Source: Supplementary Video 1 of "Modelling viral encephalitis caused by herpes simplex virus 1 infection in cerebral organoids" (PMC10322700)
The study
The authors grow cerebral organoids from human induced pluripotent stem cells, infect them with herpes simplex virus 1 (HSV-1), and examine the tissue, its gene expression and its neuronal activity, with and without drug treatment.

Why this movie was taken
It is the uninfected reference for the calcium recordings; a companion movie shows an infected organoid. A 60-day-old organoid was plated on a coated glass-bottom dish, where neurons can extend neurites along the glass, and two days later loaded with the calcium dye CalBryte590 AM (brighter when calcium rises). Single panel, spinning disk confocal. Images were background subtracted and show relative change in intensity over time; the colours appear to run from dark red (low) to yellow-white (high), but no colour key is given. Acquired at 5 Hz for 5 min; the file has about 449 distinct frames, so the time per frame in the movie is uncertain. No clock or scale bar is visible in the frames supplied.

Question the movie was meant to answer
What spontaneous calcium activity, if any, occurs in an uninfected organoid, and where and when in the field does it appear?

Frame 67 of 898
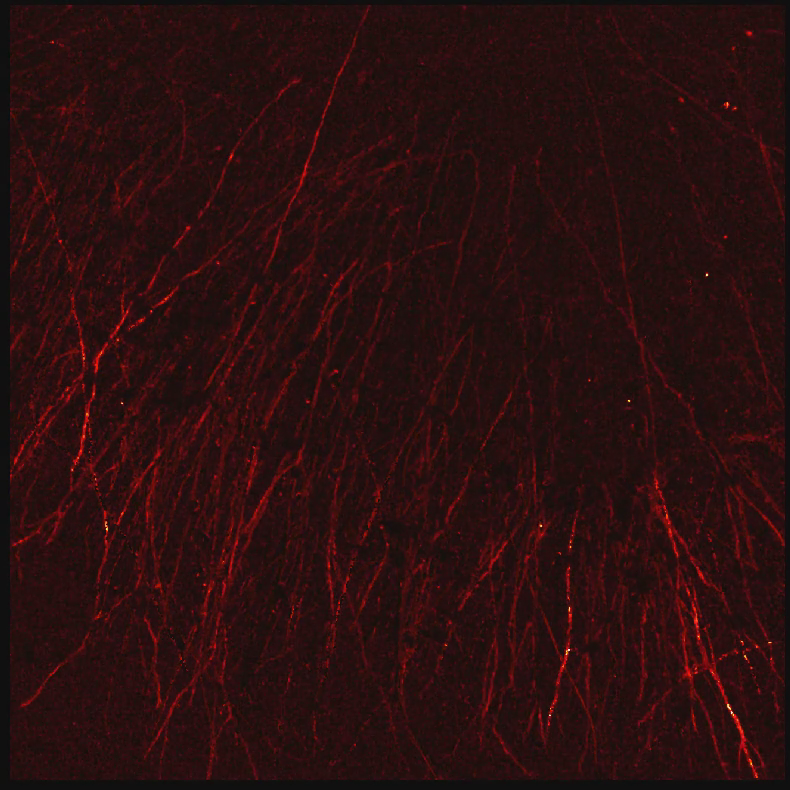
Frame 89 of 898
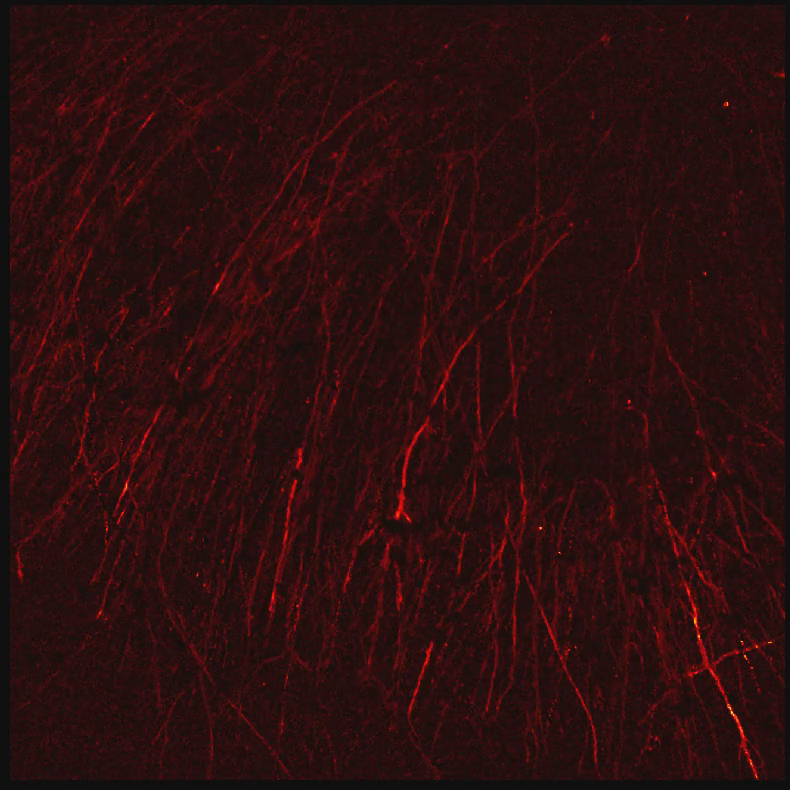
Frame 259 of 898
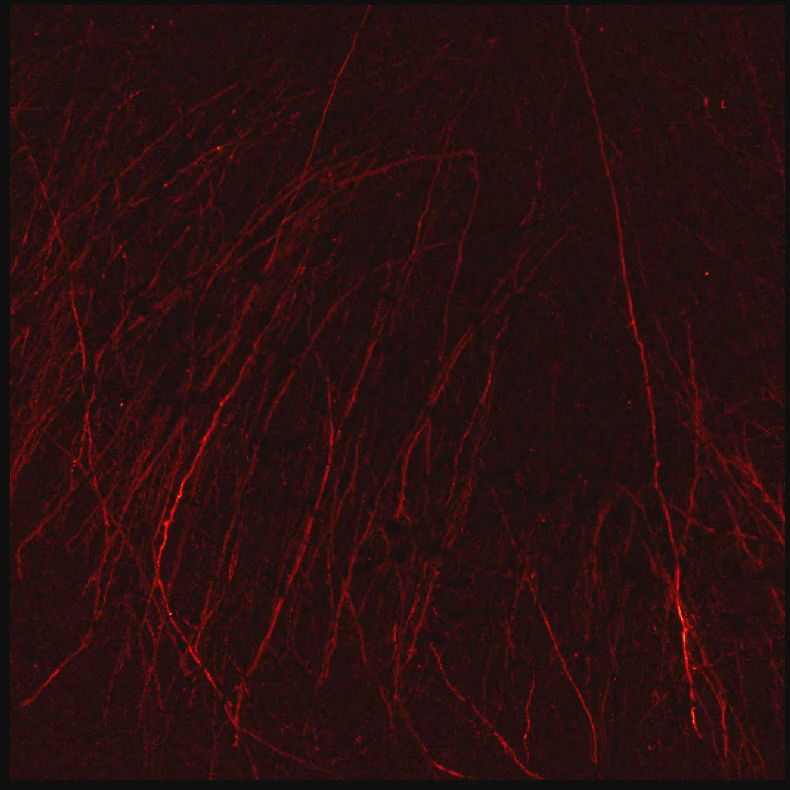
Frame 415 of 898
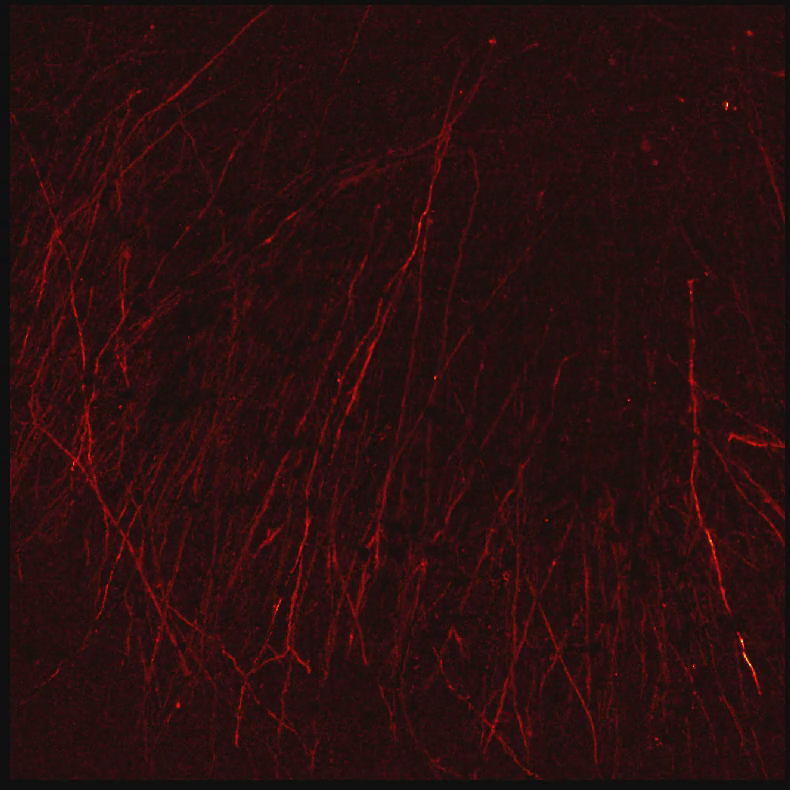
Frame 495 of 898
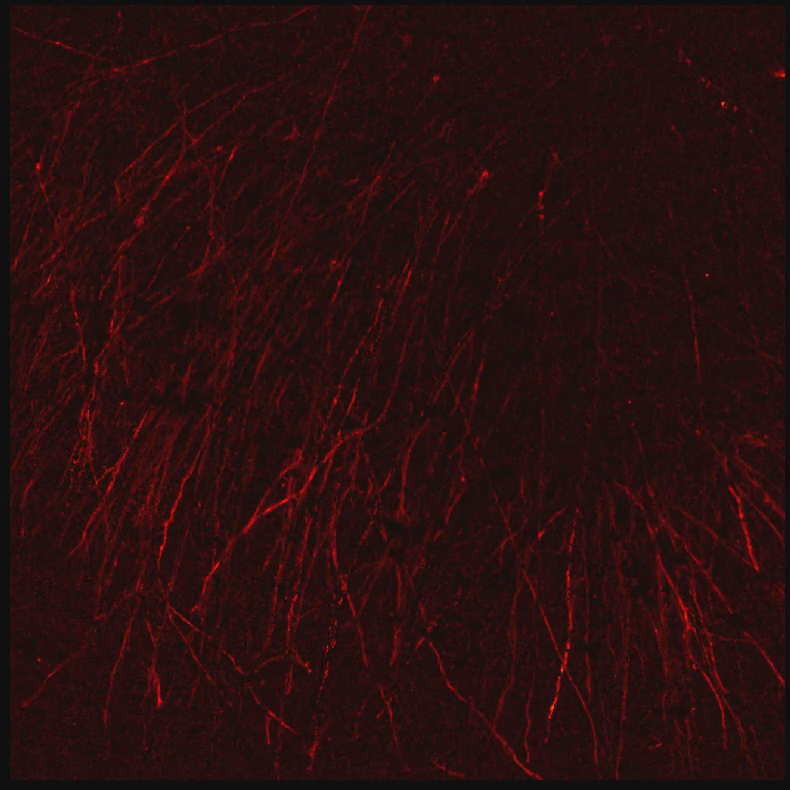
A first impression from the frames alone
Long burst cycles with a failed partial event are grouped in time, as if the network switches between two modes. Burst peaks at about 49, 155, 241, 319, 397, 479, 555, 665, 765 and 869 give intervals of 106, 86, 78, 78, 82, 76, 110, 100 and 104 frames. The notes already report a short group (first partial event carries through) and a long group (first partial event fails). What they do not say is that the order is long, then five short, then three long. If four long and five short cycles were shuffled at random, all five short ones would be adjacent in 5 of 126 orders, about 4%. A slow variable, such as drifting excitability, extracellular potassium or input from the organoid outside the field, may set whether the first attempt succeeds. This is a post hoc pattern from nine intervals.

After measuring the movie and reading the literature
Bursts restarted too soon tend to fizzle
In one uninfected organoid the neurites brighten together in ten regular waves, each opened by a small flare; four of nine flares died and these were the four that came soonest after the last wave, but nine cycles are too few to show why, or that failures really come in runs.

The test the slow-switch idea needs came out short of support, and the decisive ones, longer recordings and more uninfected organoids, cannot be run here. With four long and five short cycles, three runs or fewer arise in 9 of 126 orders (7%), or 16% without fixing the counts. Serial correlation gives p about 0.09. The quoted 4% fits one pattern chosen after seeing it.

What is seen is real. The neurite field flashes ten times, at intervals of one long, five short, three long. Each of the nine cycles opens with a small field-wide event. In five it dips by 21-39% of its rise, then grows into the burst; in four it loses 73-104% and a new event begins, 26-28 frames later. In one of those four the second event, at frame 115, was feeble too and a third was needed. The split appears in all four quadrants and is not drift, saturation or dropped frames.

A simpler predictor lies within each cycle. The four failed first events had the four shortest quiet gaps, 23-26 frames against 27-35, and gap predicts first-event size (rho 0.93; 0.88-0.95 with gap and size taken from separate pixels). That fits recovery from refractoriness: ignite too early and fewer cells join. The gap shows no serial memory.

Several measurements go against it. The feeble event at 115 came later after a burst than any first event. Among the five carried events longer gaps go with more relapse. The classes overlap in the lower-left quadrant and when gap is timed from the burst peak. At a fixed brightness level one failed and one carried gap tie. About ten predictors were tried, so one clean split would arise by chance about 15% of the time. Recovery is therefore an inference at about 55%; no mechanism was tested. A one-cycle memory depended on threshold.

The infected companion movie has no field-wide bursts and cannot test this. The paper calls the activity coordinated. Its Fig. 2c raster shows about ten bands with the same spacing by eye, probably the same recording; the supplement adds nothing.

The nearest paper I opened, on cultured rat cortex, already reports that preceding quiet time predicts burst length and response delay (PMC3240185). In the breathing circuit small bursts fail until less excitable cells recover (PMC4846382). What is left is a nine-cycle organoid example of a known kind.

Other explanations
1. Slow mode switching by drifting excitability, potassium or outside input (the reader's idea). For: order L SSSSS LLL. Against: p 0.07-0.16; trough and background show no matching drift; gap has no serial memory (p 0.34). Not excluded: potassium and excitability were not measured. ~20%.
2. One-cycle memory: failed start, then longer burst, then more depletion. For: half-height burst duration after failure 32.9-46.9 (4) vs 22-31.7 (5). Against: lost at the 0.7 threshold; duration does not predict the next gap consistently (rho -0.42 to +0.27). ~15%.
3. Random strength of each ignition, gap incidental. For: the feeble late event at 115; mixed within-class trends. Against: gap-rise rho 0.93. ~25%.
4. Different ignition site. Against: maps equally alike within and across classes; sources outside the field cannot be seen. ~10%.
5. Acquisition or display artefact. Against: checks. <5%.
Rivals 1-4 are not exclusive, so figures need not sum to 100%.

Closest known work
NEAREST, PMC3240185 (opened): cultured rat cortical networks; preceding interval best predicts network-burst length; response length grows and delay falls with prior inactivity, read as depression then recovery. Same: quiet time predicts event size. Differs: tissue, method, no failed first attempts described. Left as new: only the organoid setting and the failed-first-event form, n = 9 cycles.
PMC4846382 (opened): preBötzinger mixed-mode bursting; small bursts fail to become large until less excitable cells recover, giving whole-number cycles. Same logic, different circuit.
PMC9023056, PMC6964920 (not opened, abstracts): burstlets that may or may not become full bursts.
PMC11589196 (opened): fragmented bursts in human iPSC networks from synaptic depression plus slow afterhyperpolarisation; no gap-dependent failure in passages read.
PMC6739638 (opened): synchronous calcium transients in networks from dissociated cerebral organoids; no partial events or interval order in passages read.
PMC1857824 (opened): long-range temporal correlations in cultured networks, so slow memory would not be new.
PMC4837393 (not opened, abstract): quiet times and burst sizes in cortical networks.

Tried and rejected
Dropped frames, drift, saturation, background drift. Different spatial pattern of failed events. Previous peak height, burst area, trough level as predictors: no significant relation. Previous burst duration: rho 0.65, p 0.058 at one level, but not a consistent predictor of gap. Longer bursts after failure: threshold-dependent. Serial correlation of gap: none. Infected movie as replicate: no field-wide bursts. My first statement that the gap split the classes cleanly everywhere and that long cycles need just one extra attempt: narrowed after a check (lower-left overlap; frame-115 second attempt also failed).

